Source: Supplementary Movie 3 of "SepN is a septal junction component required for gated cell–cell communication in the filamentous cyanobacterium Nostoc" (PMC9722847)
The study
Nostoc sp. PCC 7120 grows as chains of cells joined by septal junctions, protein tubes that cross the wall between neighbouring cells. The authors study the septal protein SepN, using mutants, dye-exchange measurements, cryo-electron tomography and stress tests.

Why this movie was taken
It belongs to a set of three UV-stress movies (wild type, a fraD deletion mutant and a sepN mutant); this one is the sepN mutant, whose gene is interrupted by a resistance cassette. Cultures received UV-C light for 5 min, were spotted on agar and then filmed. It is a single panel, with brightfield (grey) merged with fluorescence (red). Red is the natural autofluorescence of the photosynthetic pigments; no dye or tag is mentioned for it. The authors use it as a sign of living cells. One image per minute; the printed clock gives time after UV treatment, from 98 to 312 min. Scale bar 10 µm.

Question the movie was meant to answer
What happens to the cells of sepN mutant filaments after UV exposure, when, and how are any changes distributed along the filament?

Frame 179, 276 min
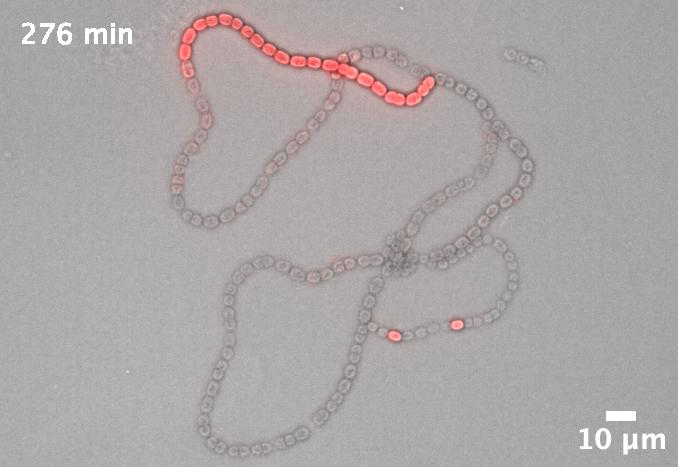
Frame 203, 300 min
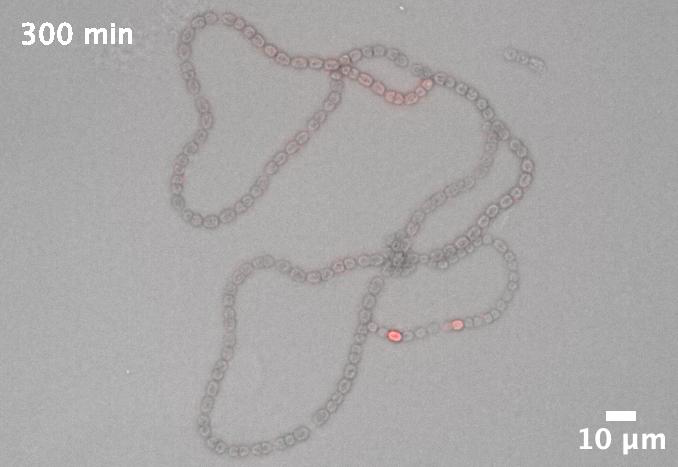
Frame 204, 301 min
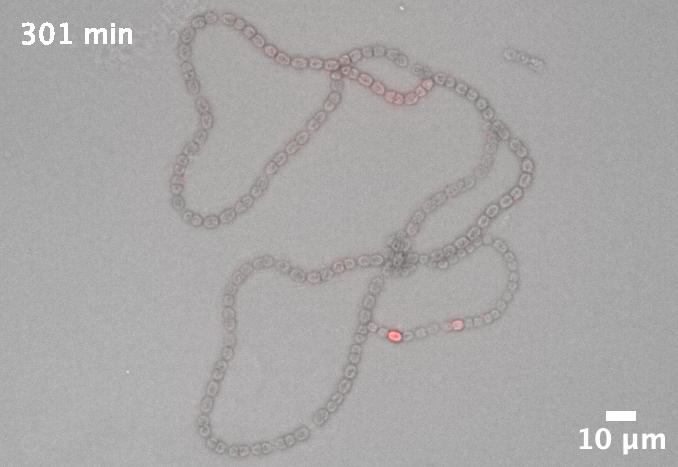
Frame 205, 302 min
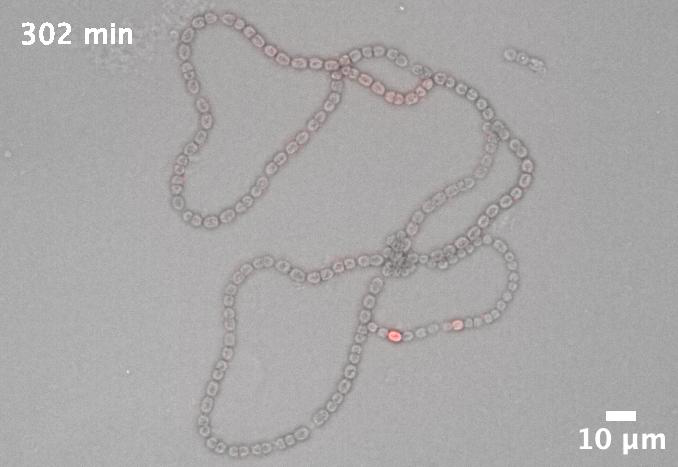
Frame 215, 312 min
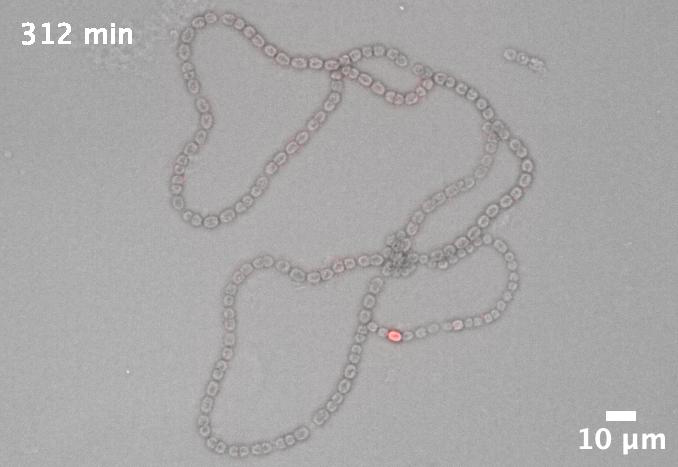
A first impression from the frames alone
Death crosses about 20 cells in order, stalls at the crossing, then restarts. Seen: pigment is lost cell after cell from the dead loop side. At 287 min several adjacent cells form a graded series from pale to bright. At 293 min the run beyond the crossing is still bright, and by 299 min it is pale. The notes put the pace at about 1-2 cells per minute with a pause at the crossing. Established: small dyes cross open septa within tens of seconds in a related Nostoc, so free diffusion alone looks too fast. Inference: each cell may fail at its own threshold before the next is loaded, as in a relay, through septa that do not close. The pause would mark a tighter septum or a sturdier cell. UV injury graded along the run could imitate this.

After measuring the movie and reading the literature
Ordered death trails an earlier narrowing of cells
In one UV-damaged chain of bacteria whose connecting channels close poorly, pigment disappeared from about 20 neighbouring cells in near-perfect order but in bursts, and almost every cell that could be tested had already become narrower about nine minutes earlier.

No cell was ablated and no potential, ion or leakage probe was imaged, so what carries the damage is untested, and there is one sepN movie. Within it, the ordered loss of pigment is real. The last 20 cells of the thick filament fade from the dead loop side to the free tip between 279 and 297 min, with rank correlation -0.98 and neighbour gaps six times smaller than in shuffled orders; 4 of 19 steps run backwards. The front waits 5.3 min at the crossing, then the last five cells go within about 3 min. The crossing is not needed as the cause: one cell there is hidden by the other strand, and similar waits occur elsewhere (6 of 41 pairs on this strand exceed 4 min).

Brightfield shows an earlier stage. In 44 of 48 testable cells on two strands the outline narrows by about 1 pixel before pigment is lost, against 1 of 92 in sham windows, with a block median lead of 8-11 min. At 273 min cells 8-17 narrow while cells 1-5 hardly change; cells 1-5 follow at about 284. Narrowing therefore reaches cells well ahead of the pigment front, so a relay in which pigment loss in one cell triggers the next does not fit. A relay at the narrowing stage remains open. I first thought that whole blocks narrow at once; across 10 blocks, narrowing is tighter in time than pigment loss in 3 and looser in 7, so I drop that as a general claim.

Narrowing is not a mark of open septa. It precedes isolated deaths in wild type (19 of 24) and is missing in ΔfraD (1 of 31), although ΔfraD also loses cells in blocks. What differs in wild type is spread: 1 of 40 neighbour pairs falls within 2 min, against 71 of 98 in sepN, and surviving neighbours of dying wild-type cells do not narrow.

Spread follows the chain: close strands that are not chain neighbours differ by a median 17 min, chain neighbours by 1. UV was given in liquid before spotting, against a dose gradient on the agar. Shared lineage is not excluded. Dye-like diffusion, at the paper's recovery constant, would need about two hours for 20 cells, so it is too slow, not too fast.

The paper already reports collective lysis and failed closure, and Supplementary Fig. 8a shows step-like falls. Left as new are the order, the waits and the early narrowing, not found in the literature searched. Ablating one cell while imaging unmerged brightfield would decide.

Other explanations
1. Strict one-cell relay triggered by pigment loss (first reader). For: rank order. Against: narrowing runs about ten or more cells ahead of pigment loss in A cells 8-20, and cells go in bursts. A relay acting at the narrowing stage is NOT excluded, since in 7 of 10 blocks narrowing is spread over minutes. About 20%.
2. Passive dye-like diffusion alone. With the sepN- R of about 0.058 /s read by eye from Fig. 3d, half-depletion from a dead end takes 0.3 min for 1 cell, 8 for 5, 32 for 10 and 126 for 20, and slows with distance. The observed front does not slow. So diffusion is too slow for 20 cells, not too fast as the first reader wrote. Faster ions or a threshold after slow equilibration are not excluded. About 10%.
3. UV dose gradient or pre-set vulnerability. UV was given in liquid before spotting, and close non-chain neighbours do not match, against a gradient on the agar. Shared lineage could still set the bursts; untested. About 8%.
4. Imaging artefact. Overlap spoils cell 7; focus steps are field-wide; sham windows give 1/92. About 2%.

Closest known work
Nearest, PMC9722847 (opened, source): same movie; collective lysis of adjacent cells, step-like falls in living-cell counts, failed septal closure after UV. New here: positional order with counts, stalls away from the crossing, and narrowing about 9 min before pigment loss.
PMC5210496 (opened, passages): septal exchange as simple diffusion, defines R; no cell death.
PMC9415839 (opened, passages; review): says volume change as an early death sign is limited by the rigid wall; the narrowing here is a small exception in kind; no spreading death in passages read.
PMC13578307 (opened, passages): CSE and septal communication; no UV-induced spreading death in passages read.
Abstract openings only: PMC7845620 (communicating and non-communicating cells in one filament), PMC11351039 (FraI), PMC10023807 and PMC5745230 (fungal septal pore plugging after wounding).

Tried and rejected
My first reading, that blocks deflate together and only pigment loss is ordered, was tested on all 10 measurable blocks and holds in 3; withdrawn as a general claim. The idea that a long narrowed-but-pigmented phase is particular to sepN- was rejected: WT shows it. Automatic septum picking from red dips failed, so septa in the run were set by eye. First width measure jumped to inner rims, replaced by a bounded outline search. The a check quiet-window control was invalid. Raw widths without a reference give many sham steps (A 12/40, B 14/52 at -0.5 px or below), so only the live-referenced counts are used. WT width maps slip in places; 4 of 28 WT cells excluded. Pre-loss brightening: none; mean signal dips about 7% from 12 to 5 min before loss. The crossing as cause of the stall: not established.

